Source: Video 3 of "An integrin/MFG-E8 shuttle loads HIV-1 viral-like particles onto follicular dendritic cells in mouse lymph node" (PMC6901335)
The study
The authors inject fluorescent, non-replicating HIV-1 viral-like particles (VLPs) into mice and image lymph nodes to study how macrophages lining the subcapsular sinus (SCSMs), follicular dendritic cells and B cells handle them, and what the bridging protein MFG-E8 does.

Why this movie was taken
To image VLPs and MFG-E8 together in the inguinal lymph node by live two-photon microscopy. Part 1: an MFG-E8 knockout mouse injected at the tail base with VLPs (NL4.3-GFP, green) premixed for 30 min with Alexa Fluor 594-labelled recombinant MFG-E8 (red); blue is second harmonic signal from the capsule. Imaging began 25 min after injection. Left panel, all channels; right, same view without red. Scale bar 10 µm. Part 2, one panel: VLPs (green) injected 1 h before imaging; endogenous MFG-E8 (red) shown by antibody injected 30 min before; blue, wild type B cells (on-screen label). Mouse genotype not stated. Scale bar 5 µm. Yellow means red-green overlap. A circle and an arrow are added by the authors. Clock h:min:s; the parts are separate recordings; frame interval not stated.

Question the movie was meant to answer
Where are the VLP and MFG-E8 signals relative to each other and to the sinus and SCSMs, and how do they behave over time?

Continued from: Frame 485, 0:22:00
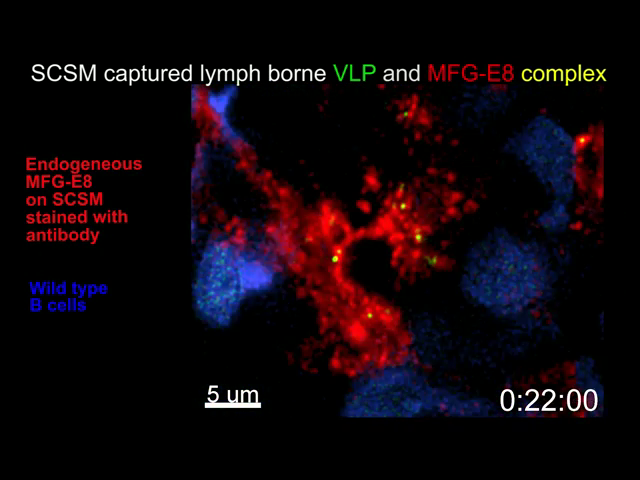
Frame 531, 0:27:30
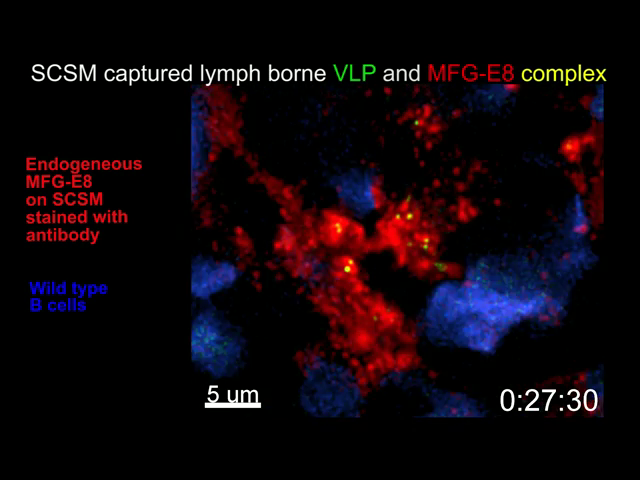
The macrophage holds its main VLPs while its cleft partly closes and B cells return to its edges. The cleft-edge VLP and its companion, the upper-arm VLPs and the VLP on the separate MFG-E8 patch all shift roughly 1 µm in a similar direction, mostly tissue drift. The cleft narrows from 23:50 as the arms close in beside a thickening MFG-E8-bearing bridge, so its widening was reversible flexing. Two lower-arm VLPs are visible together at 23:06-23:50, supporting two spots alternating in visibility. VLPs sharpen into doublets on the upper arm and macrophage body, through separation or focus.

B-cell signal enters the cleft itself at 25:18. By 26:02 it forms a band overlapping MFG-E8 along the upper arm's inner edge and ending close to the arm-tip VLP; by 26:24 it is gone, with the VLP still in place. It is probably a process slipping along the arm or just above or below it. A large, bright B-cell front, possibly from the earlier docked cell, then spreads across the cleft's mouth from the lower arm. At 27:08 its edge comes within about 1 µm of the arm-tip VLP, and by 27:30 it has drawn back to about 1.5-2 µm. Another B cell appears at the notch above the bridge. Neither carries a distinct VLP; the cell left of the ridge moves away with only diffuse speckle.

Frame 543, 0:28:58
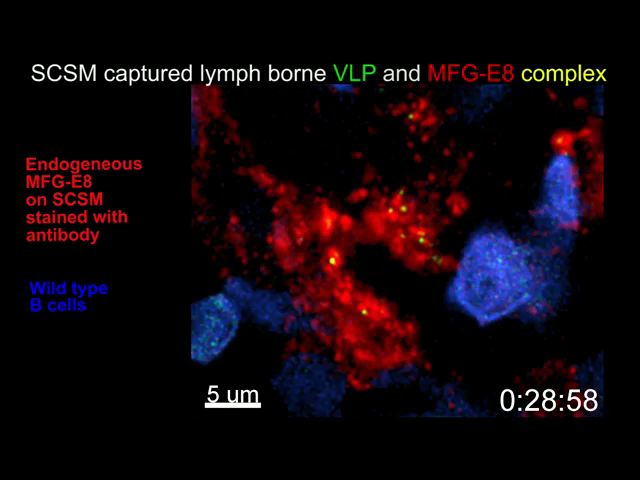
A B cell now touches the arm that holds the retained VLPs, yet the macrophage keeps them. By 0:27:52 it pushes a short lobe against the MFG-E8-bearing arm tip, then draws the lobe in. By 0:28:58 it is a compact cell about 7 µm wide, still abutting the tip. The arm-tip VLP moves about 1 µm, like its neighbours, so drift is enough to explain it.

The best pickup candidate lies elsewhere. A VLP spot appears at 0:27:52 beside a separate MFG-E8 deposit and is fainter at 0:28:14, as a second B cell advances toward it. By 0:28:36 that cell's tip covers the site and the spot is no longer distinct. Contact, pickup or loss of focus are all possible.

A third B cell stretches to the lower arm's outer edge by 0:28:36, then dims as it overlaps MFG-E8 signal, probably slipping above or below the macrophage. The cleft reopens as the bridge thins, supporting reversible flexing, while the lower-arm VLP stays and sharpens.

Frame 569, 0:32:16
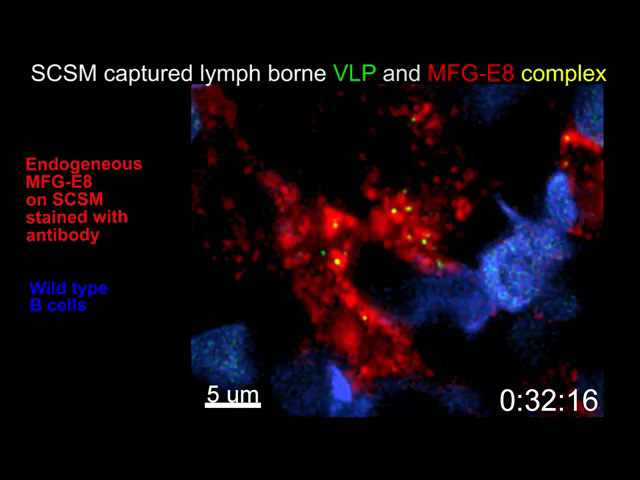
The macrophage keeps its main VLPs through another prolonged B-cell contact, and the best pickup candidate now looks like retention too. The VLP beside the separate MFG-E8 deposit, which I lost at 0:28:36, is visible again from 0:29:20. It stays with that deposit as the B cell's tip shifts, so the tip had probably only masked it.

The B cell at the upper arm first extends away from the tip, then rounds up against it by 0:30:04. It points back toward the tip and overlaps it with a lobe at 0:31:32. By 0:32:16 its bright body has backed off 2-3 µm and bears a thin spike about 3 µm long, probably a probing process or retraction tether. A dimmer B-cell sheet, from this cell or another, spreads below the arm and across the cleft's mouth toward the lower arm. The arm-tip VLP shifts only about 0.5 µm, like the other main VLPs.

At 0:31:32 alone, a second, thin B-cell-labelled strand about 3-4 µm long runs down the cleft's inner wall to within about 1 µm of the cleft-edge VLP, then is gone by 0:31:54 with the VLP unmoved. It may be a fine process probing between the arms, but one time point cannot show contact. A VLP spot with little MFG-E8 persists near the cleft-edge VLP from 0:30:26, through separation, movement or focus.

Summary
Macrophages lining the subcapsular sinus act as a filter, holding lymph-borne VLPs in territory rich in MFG-E8. In the MFG-E8 knockout, VLP clusters already sit in the SCSM zone with recombinant MFG-E8 when imaging starts, 25 min after injection. New VLP bodies appear in the sinus at 2:00. One, bearing MFG-E8, abuts a resident deposit from 4:00 and forms one mixed body from 5:20; it shrinks after 9:00, then rejoins and parts again. Other clusters rearrange over micrometres through 16:40. MFG-E8 signal about doubles from 2:20 to 16:20, while the capsule's signal nearly vanishes, so accumulation and a deepening focal plane cannot be separated. VLP-free MFG-E8 bodies pass through the sinus side at 8:40-9:00 and 14:40-15:00.

In the second recording, an hour after VLP injection, VLP spots sit on a branched macrophage bearing endogenous MFG-E8. The macrophage flexes around its cleft, carrying VLPs 2-3 µm by 5:08. The main spots persist to 32:16, but about a third of detectable spots are lost by 22:00, for reasons the movie does not show. B cells crawl past or overlap it (6:58-8:04), dock at the upper arm for about four minutes (13:56-17:58) and return from 25:18. None visibly removes a VLP.

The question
Partly answered. VLPs and MFG-E8 share the SCSM zone across the sinus from the capsule (part 1, 0:00; circled mixed cargo at 14:20). In part 2, many discrete VLPs overlap endogenous MFG-E8 on the macrophage (5:08, 11:22, 32:16). Overlap is incomplete and can change: much MFG-E8 lacks VLPs, and the arm-tip VLP shows almost no MFG-E8 for eight minutes but overlaps it from 16:30. Over time, main cargo is retained while rearranging locally; apparent arrival and capture at 2:00-6:20 rests on one uncertain track. The movie cannot separate surface-held from internalised cargo, and SCSMs lack an independent marker. Without an MFG-E8-free comparison it cannot show that MFG-E8 is required; CD169 is known to capture retroviruses on SCSMs (PMC6331384).

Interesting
1. Wild-type B cells repeatedly reach the same VLP-bearing arm (9:10, 11:00, 13:56-17:58, 27:08-32:16), and a thin B-cell strand nears the cleft-edge VLP at 31:32. This could be antigen sampling or simply crowding. I am confident of close approach, but not of membrane contact or preference. Test with fast volumetric imaging, a macrophage membrane label, and comparison of VLP-bearing and VLP-free arms or VLP-specific and non-specific B cells.

2. The macrophage's cleft narrows and reopens, and its edge moves with VLPs (5:08, 22:00-28:58). Flexing might expose cargo or make room for B cells. Confidence is moderate, because depth shifts also alter the outline. Test with a macrophage membrane reporter and, in slices, actin inhibition.

3. The captured complex moves steadily at 2-3 µm/min, then compacts and separates again (part 1, 2:20-14:20). Cargo may ride along a process and stay linked without fusing. Confidence is low, because focus varies. Test with labelled membrane, a pH-sensitive VLP reporter to detect acidic compartments, and MFG-E8 unable to bind integrins.

